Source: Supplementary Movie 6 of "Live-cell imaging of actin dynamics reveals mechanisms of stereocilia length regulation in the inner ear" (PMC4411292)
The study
The authors culture utricles (balance organs) from 2-5-day-old C57Bl6/J mice and film fluorescent actin in single sensory hair cells, to test how the actin cores of stereocilia are maintained. DNA is delivered by gene gun on 1 µm gold particles.

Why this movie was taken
Every transfected cell filmed was sorted into a class, and the classes are shown as montages; this is one of them. Cells express wild-type EGFP-β-actin, shown in grey; brighter means more tagged actin. About nine separate boxes are visible at the start, each a maximum intensity projection of one region, cropped at unchanged magnification. Contrast was normalised in each frame, so brightness and background cannot be compared directly between frames or boxes. A box going black probably means its recording ended (unsure). Spinning disc confocal; the methods give one stack per hour for 62-92 h, with transfer to imaging 24 h after transfection. No clock or scale bar is printed.

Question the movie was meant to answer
What do the hair bundle and its tagged actin look like in each cell, and do they change during filming?

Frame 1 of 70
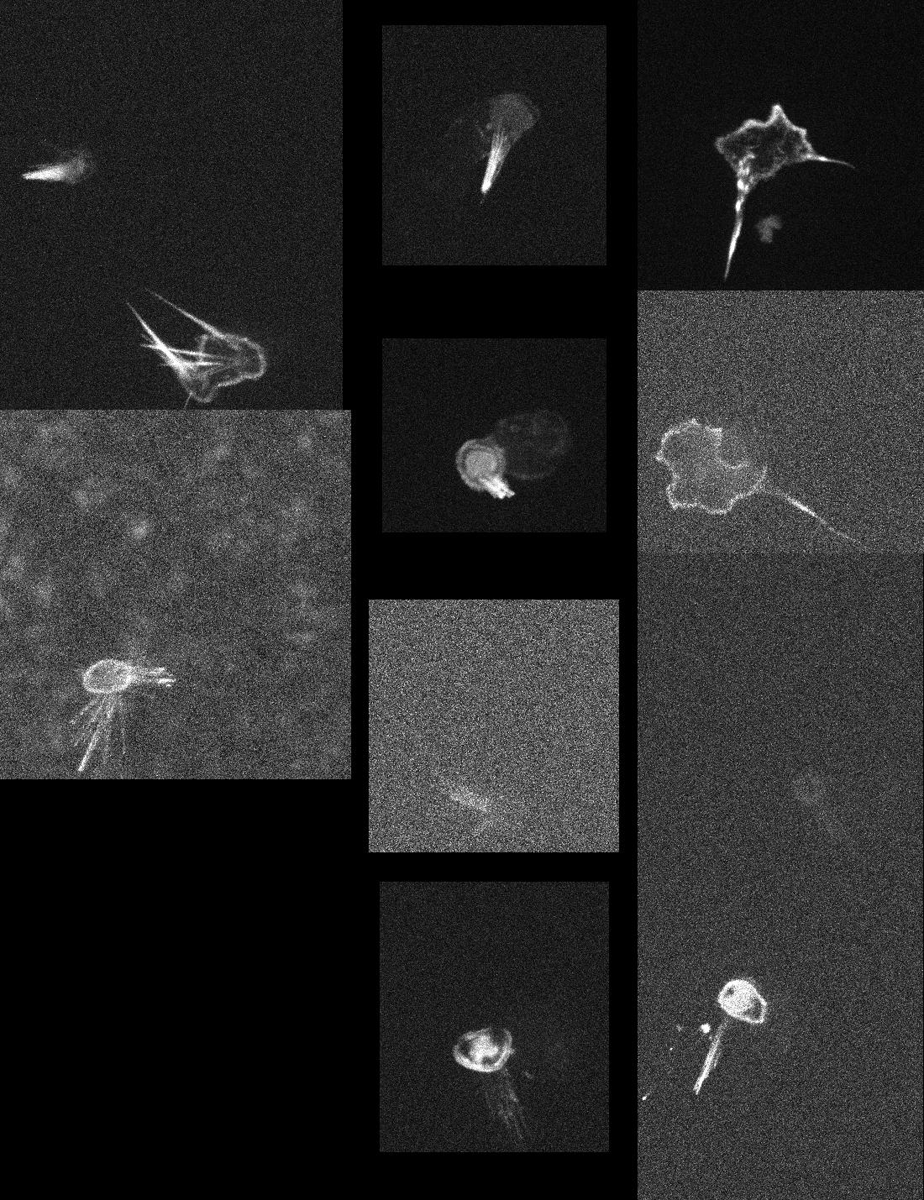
These are sensory hair cells of the neonatal mouse utricle. Each normally carries a staircase bundle of stereocilia, microvilli-like rods with a core of parallel, crosslinked actin filaments. The rods are anchored in the cuticular plate, an actin mesh beneath the apical surface, which is ringed by a junctional actin belt. Deflecting the bundle opens tension-gated channels, so rod length and cohesion matter. The experiment asks whether the cores are static or keep exchanging actin: EGFP-β-actin mixes with the cell's own pool, so signal marks where tagged subunits have been incorporated, and later frames can show whether that pattern or the bundle's shape changes.

By this first stack, tagged actin is already in the bundles of most cells. It runs along much of the visible shaft in several, but its distribution differs: the single tight shaft is about half as bright again in its outer third as near its base, whereas the lowest middle bundle is brighter near its base. In cochlear hair cells, newly made EGFP-actin enters at tips first and then around the shaft (PMC12215623), so these cells may be at different stages of labelling; overlapping rods could also shape the pattern. Several cells, including a short-bundled one, show a bright belt around a labelled cuticular plate.

Bundle architecture varies. Some bundles are compact and tapering, while two cells at one side of the montage have splayed, diverging rods. Two others have jagged, angular outlines and one or two long, thin projections, perhaps fused or distorted bundles or stressed cells; one frame cannot decide. One cell is barely above noise.

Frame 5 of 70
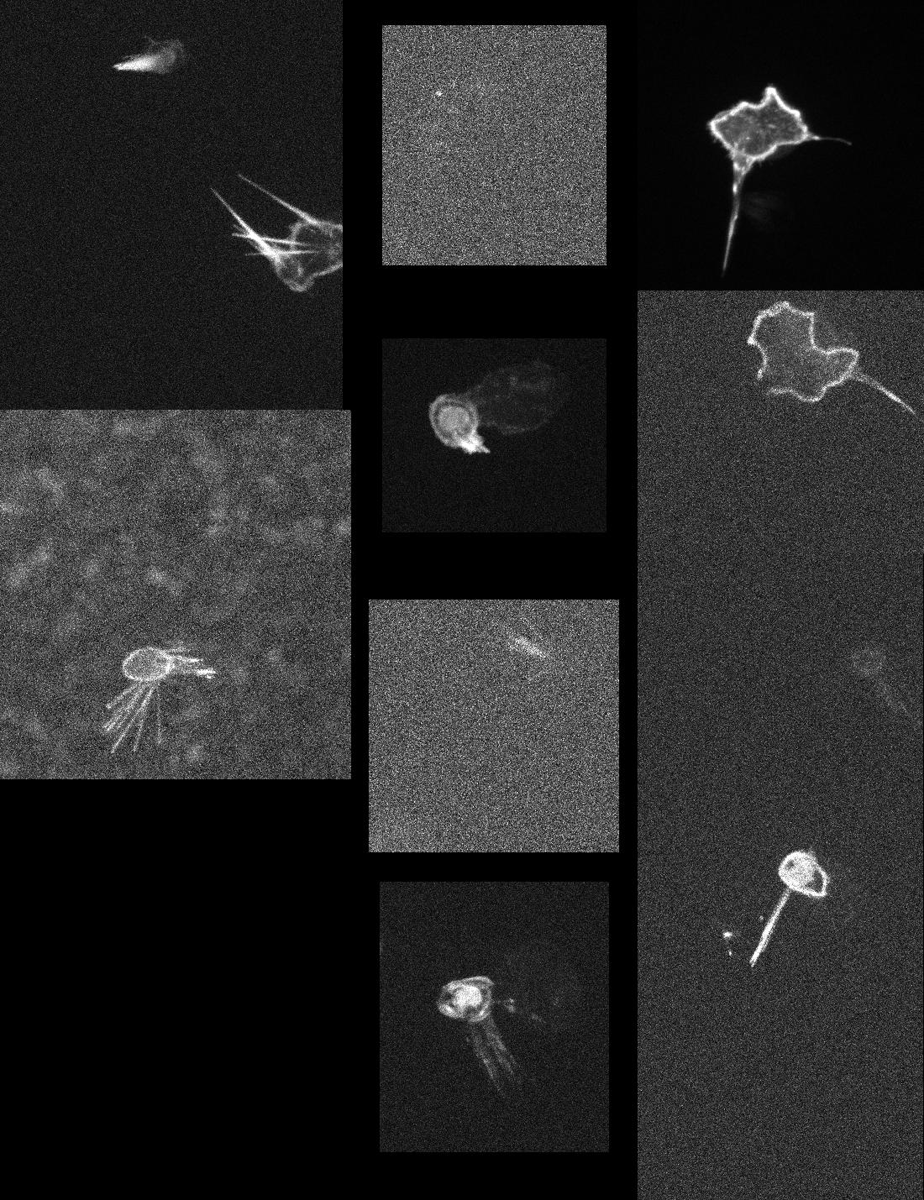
One cell loses its actin signal within about two hours while the others keep their architecture. The hair cell with the compact, tapering bundle stays intact through frame 3. At frame 4 its apex persists, but the bundle is reduced to a faint stub, and by frame 5 only a speck is left. Faint fragments appear beside it from frame 2, so the cell is probably dying, with its membrane rupturing or the cell being shed. A shift out of the imaged depth could also remove the bundle first. Ordinary actin turnover would be a poor explanation for such an abrupt loss of the whole cell's signal.

The surviving bundles mostly travel with drifting tissue. In the upper splayed cell, the rods keep nearly the same lengths and angles over roughly four hours, which fits stable cores but does not rule out balanced subunit exchange. The two jagged cells also keep their outlines and projections, which argues against rapid collapse. In the upper one, the peripheral actin has brightened relative to its long projection, perhaps through cortical incorporation.

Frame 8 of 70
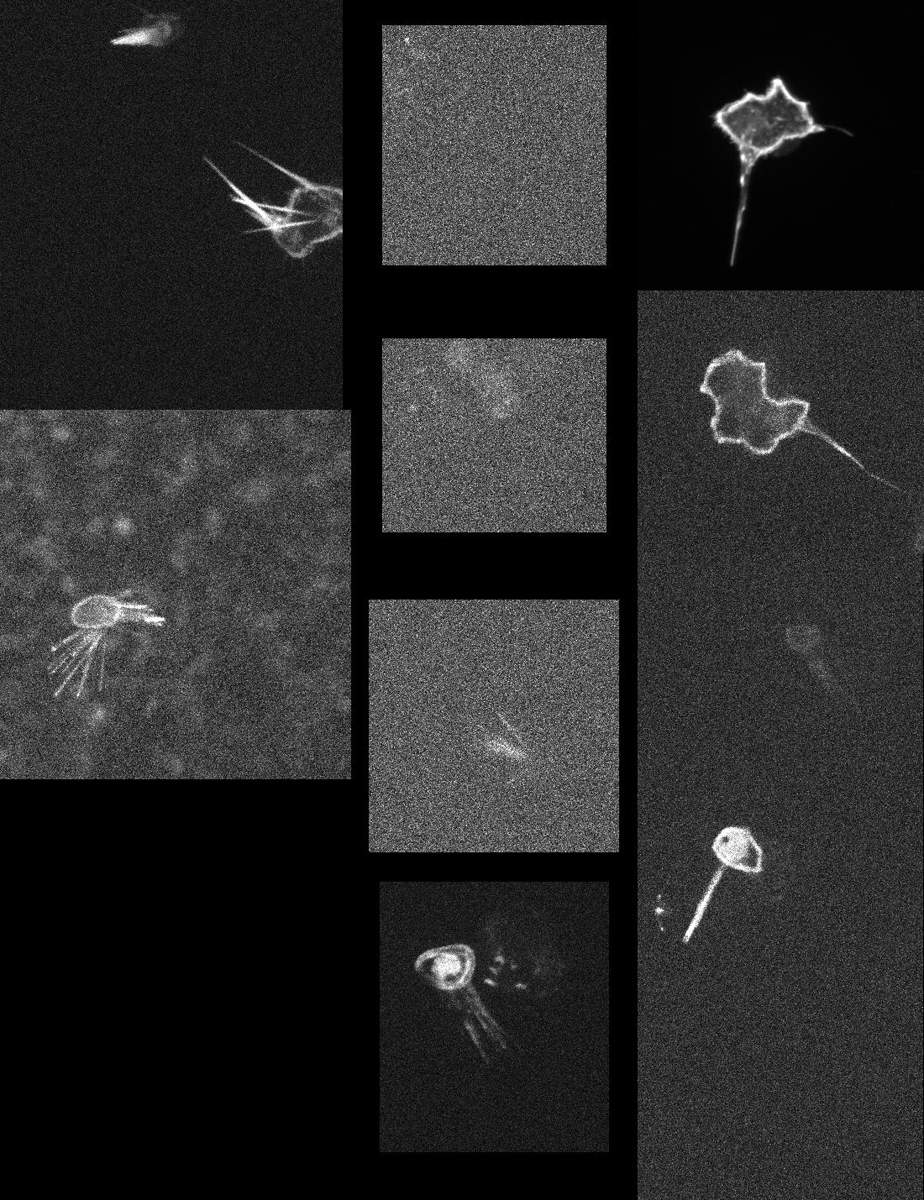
A second hair cell loses its actin architecture, and this time the cell body changes first. At frame 6 this cell, with the short, compact bundle, still has its apical ring, cuticular plate and a large, faintly labelled body. By frame 7 the body is smaller and its actin has gathered into clumps, while the plate stands out more. One hour later the bundle and apex are gone, leaving only diffuse remnants. Cortical collapse followed by rupture or extrusion fits this sequence better than stereocilia shortening or a focus shift alone. The trigger is unknown; transfection injury, culture stress or phototoxicity are possible.

The lowest cell in the same column may also be stressed: bright actin puncta multiply beside its apex, probably in the cell body, yet its bundle persists.

The splayed, jagged and single-shaft cells keep their forms as they drift, so bundles remain stable while their cells survive.

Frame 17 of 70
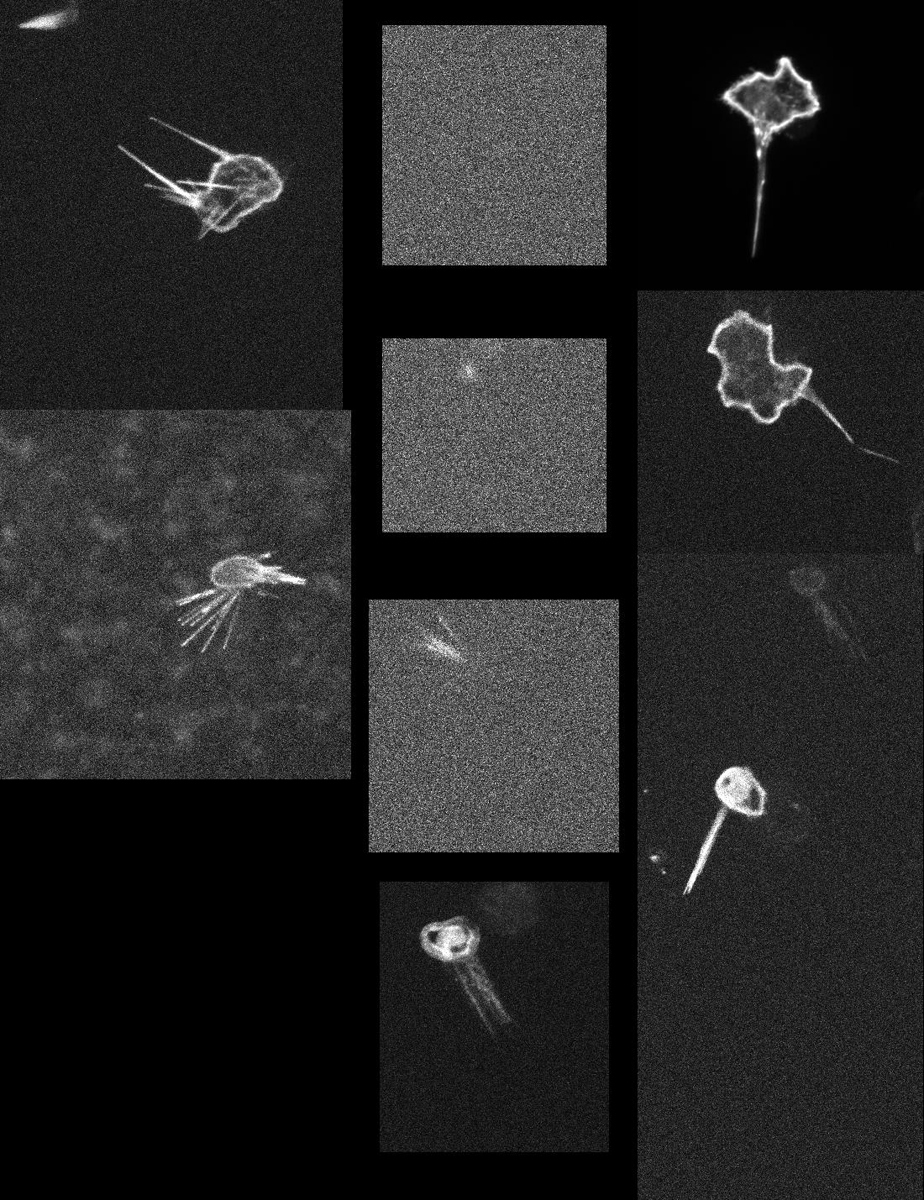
The lowest hair cell of the middle group appears to lose the actin organisation of its body while its hair bundle survives. The faintly labelled rounded mass beside its apex keeps nearly the same offset as the cell drifts, and the earlier short-bundled cell had a similar body beside its apex, so this is most simply the cell's own body, although an attached neighbour cannot be excluded. Within it the actin puncta thicken into short rods, joined by longer straight rods from about frame 9. By frame 15 the mass has shrunk and holds a bright clump and an oblique streak, and by frame 17 only a smooth, round haze remains. The apical belt, cuticular plate and stereocilia persist throughout, so the apical actin outlasts the disruption beneath it.

In the upper splayed cell, one rod lies obliquely across the apex from frame 14 on, just as another rod disappears from its old position. It probably pivoted at its base, perhaps after losing links to other rods, rather than grew.

The upper jagged cell loses its thin side projection by frame 13 but keeps its thicker one. The lower splayed fan swings by about 12 degrees as a unit with nearly unchanged spacing, while the single-shaft bundle lengthens by about a tenth, so stable form here does not mean static length everywhere.

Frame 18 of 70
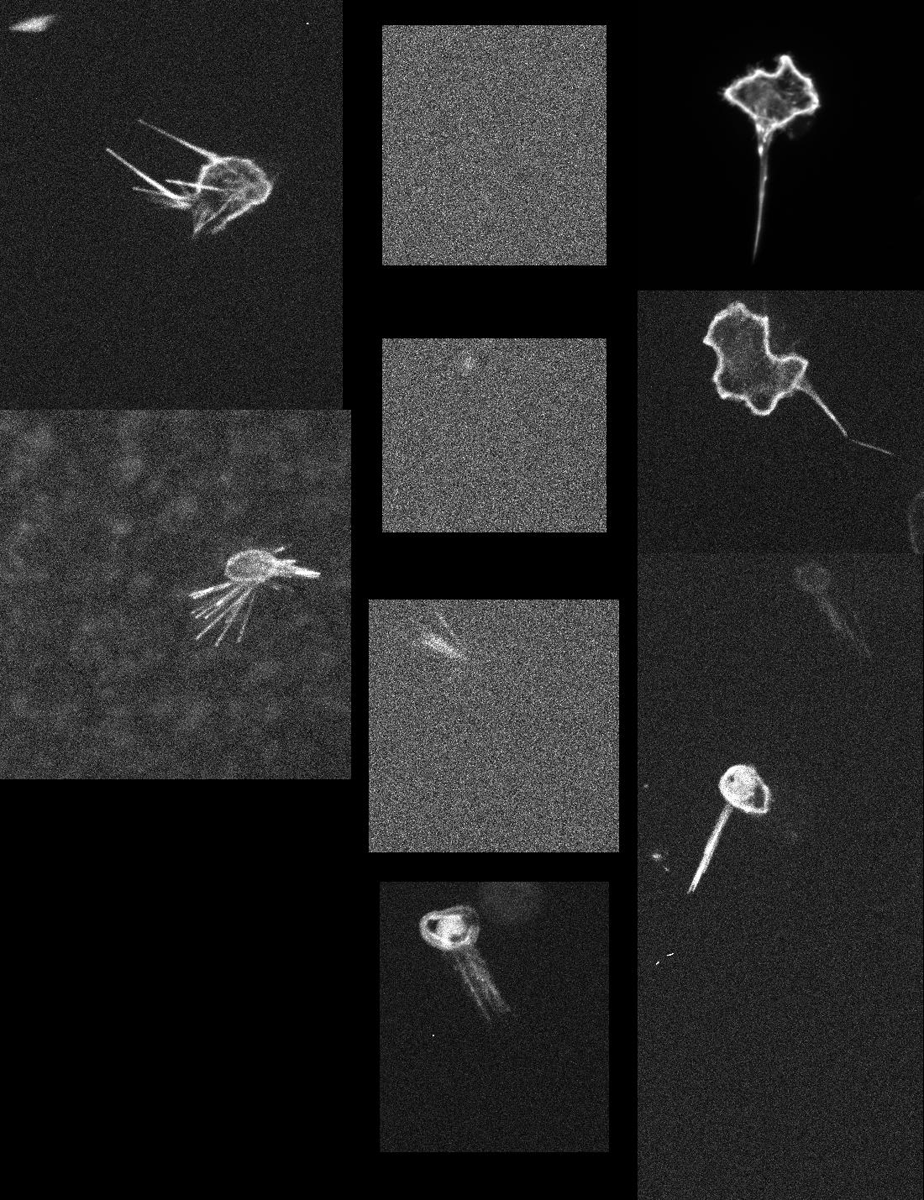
The surviving hair cells hold their bundle architecture through this hour, so any actin exchange in the cores is either slow or balanced enough to leave rod length unchanged over so short a time. The lower splayed cell is the clearest test: the whole cell shifts, yet its fan of rods keeps the same lengths and angles, as expected if tissue drift carries rigid, plate-anchored cores along.

In the upper splayed cell, the cortex along one edge becomes ragged and incomplete, together with part of the rod lying across the apex. The companion montage of damaged cells shows the same cell at this hour with that edge still closed, so the stack shown here probably missed part of the cell's depth and this is not evidence of rupture.

The lower jagged cell's long projection has a gap in its tagged actin near the end, and the distal piece moves with the cell at nearly the same spacing. That piece therefore is probably still tethered, perhaps by membrane around a broken or poorly labelled core, though movement during the z-stack could also create such a break. The lowest middle cell also keeps its belt, plate and rods after the apparent collapse of the body beside its apex.

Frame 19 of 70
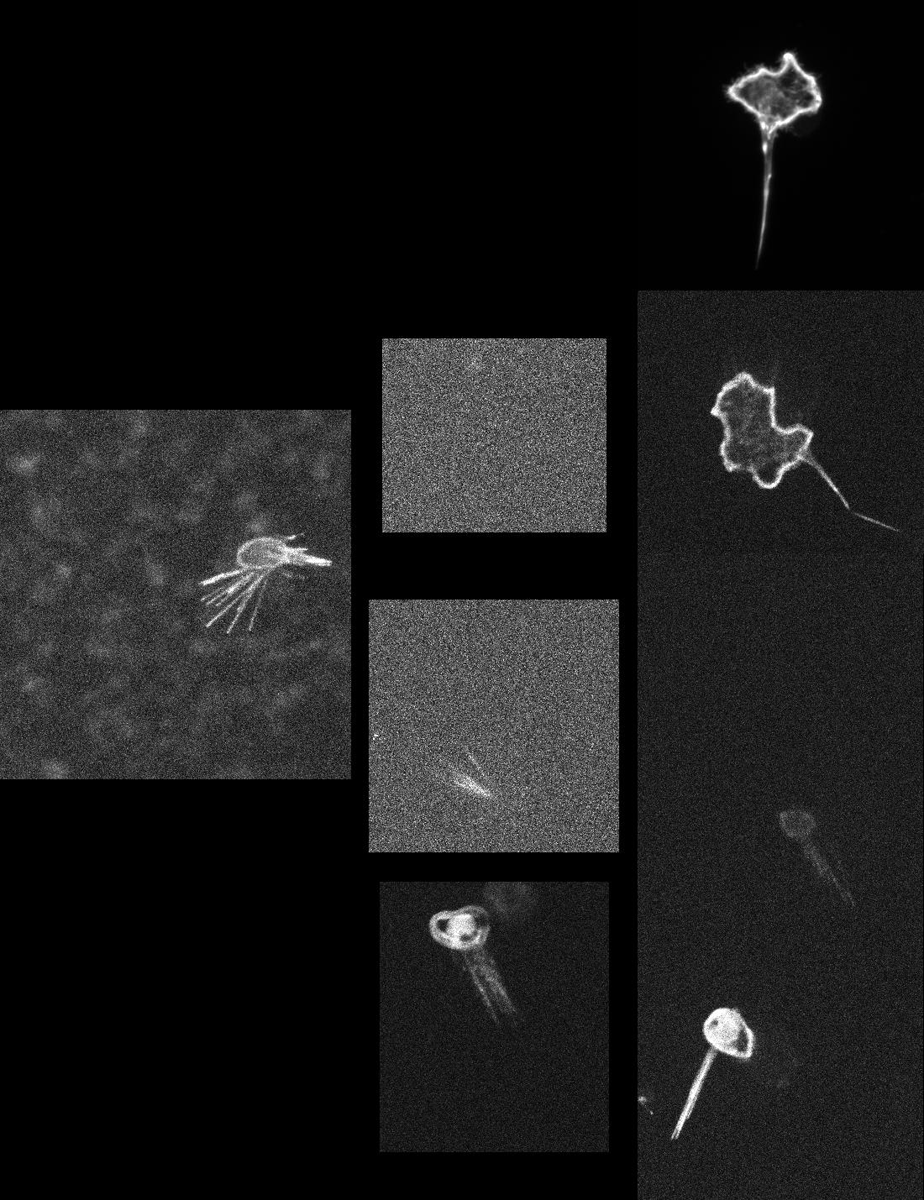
The surviving bundles keep their form through an abrupt change of position, as expected of stiff rods anchored in their cells. The single-shaft hair cell and its dimmer neighbour travel together by almost the same distance, about four apex widths, each keeping its apex and rods at the same angle. The faintest bundle and the lower jagged cell jump in the same hour by different amounts, while the other fields barely move. Repositioning of those recorded fields is therefore more likely than cell migration. The lower splayed cell's fan keeps its form.

The lower jagged cell gives the most useful test. It moves by a large part of its own width, yet the distal piece of its projection follows with the same small gap. This strengthens the case for a tether, and makes movement during a stack a less likely cause of the break.

The upper splayed cell is no longer recorded here, but the companion montage of damaged cells still shows it with a closed apex and rods at this hour, so the blank box is not death. In one of the boxes where a cell was lost, the faint remnant has almost vanished, probably through dispersal or bleaching of leftover tagged actin.

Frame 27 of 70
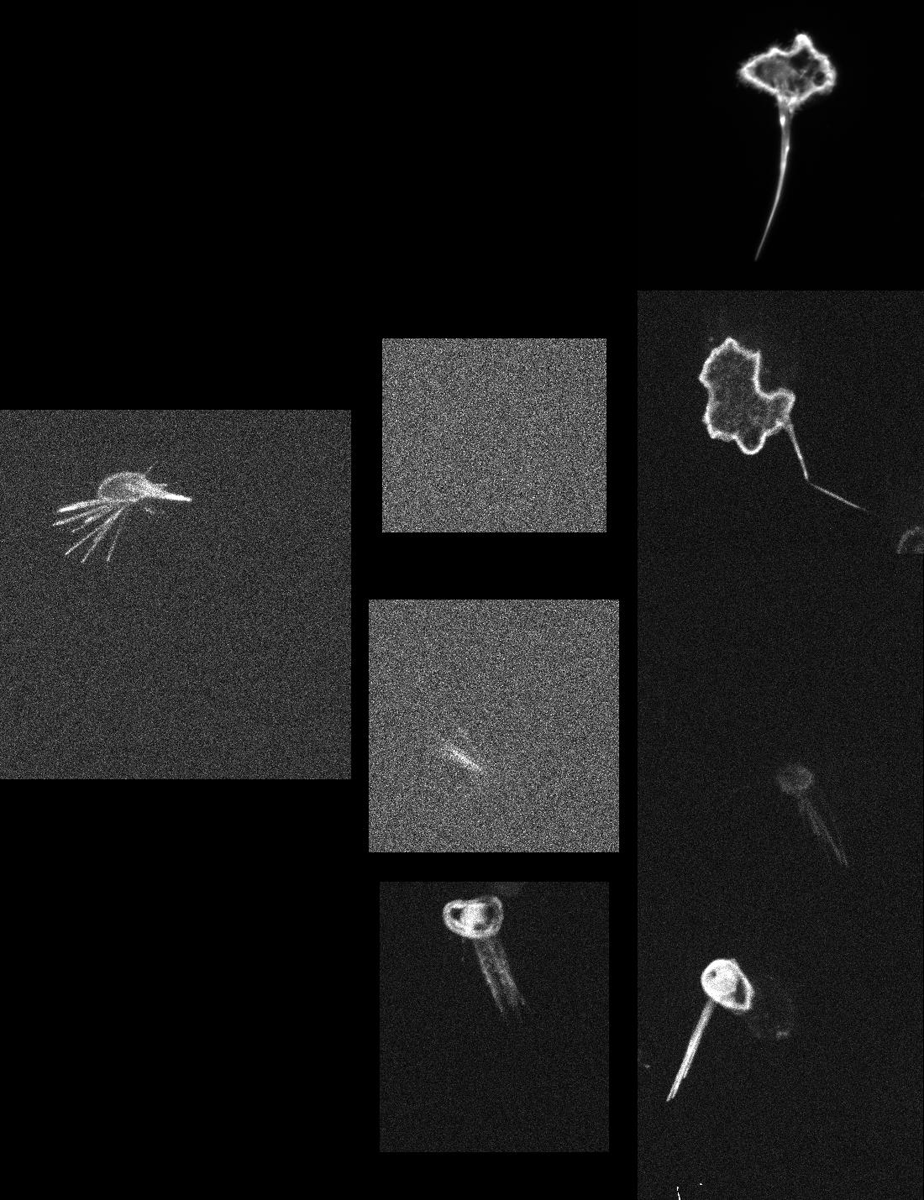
The upper jagged cell's long projection is drawn out and bowed over about eight hours, behaviour the straight rods in cohesive bundles do not show. Its tip stays almost still while the cell body moves away, and its contour lengthens by roughly a fifth, so the tip is probably caught on surrounding material while the process grows or is pulled. It stays continuous and gently curved, and short spikes appear around the cell's cortex, a sign of active peripheral actin.

In the lower jagged cell, the segment nearest the cell swings at its base and the angle across the small actin gap sharpens. The distal piece stays attached, which favours a flexible hinge, probably membrane around an interrupted core. Some apparent lengthening there may be rotation into the projected plane.

The single-shaft bundle lengthens by about a tenth and its dim neighbour by somewhat less, each at a nearly constant angle. Neither apex shortens along the bundle axis, so stereocilia elongation is more likely than tilt, although tilt is not excluded.

The lower splayed cell jumps between frames 20 and 21 as its background changes, which suggests repositioning or refocusing rather than migration, and its fan stays intact.

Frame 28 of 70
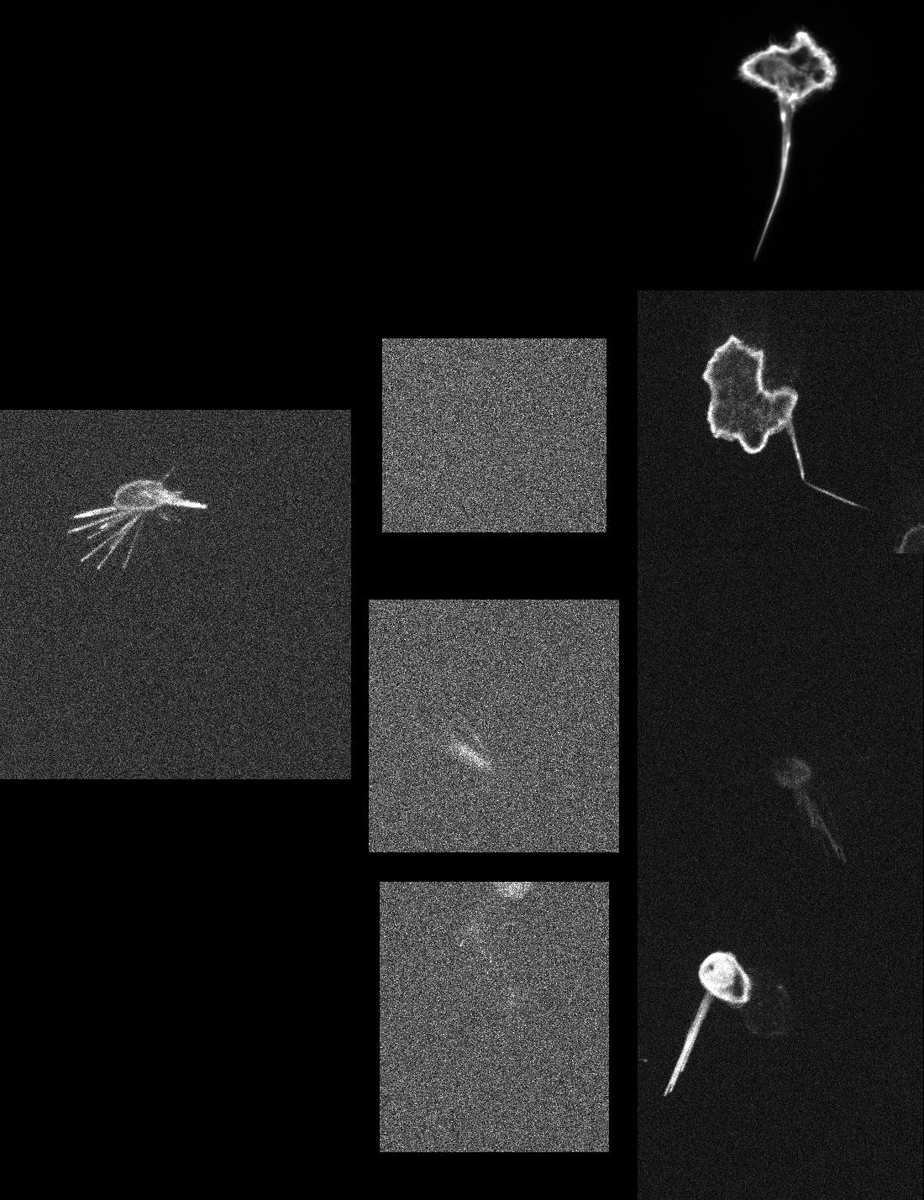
The lowest middle hair cell loses its whole actin architecture within one hour, probably by dying or being shed. At frame 27 it still had its apical belt, cuticular plate and full-length rods. Now only faint specks remain near the former apex and along the bundle's course. Because belt, plate and rods disappear together with no preceding shortening, membrane rupture and loss of cell contents, or extrusion, fits better than treadmilling or gradual core disassembly. A focus shift is possible, but the rounded patch beside the former apex stays in place, which makes a large displacement less likely. That patch was already faintly present, and its apparent brightening is probably from contrast normalisation.

The patch is what remains of the rounded mass that lost its actin rods about eleven hours earlier. If that mass was this cell's own body, the apex and bundle held together long after the rest of the cell was disturbed, and this is the final step of one death; if it was a neighbour, the link is uncertain. The lower splayed cell shifts with its fan intact, and the single-shaft and jagged cells keep their forms, so this loss is specific to one cell.

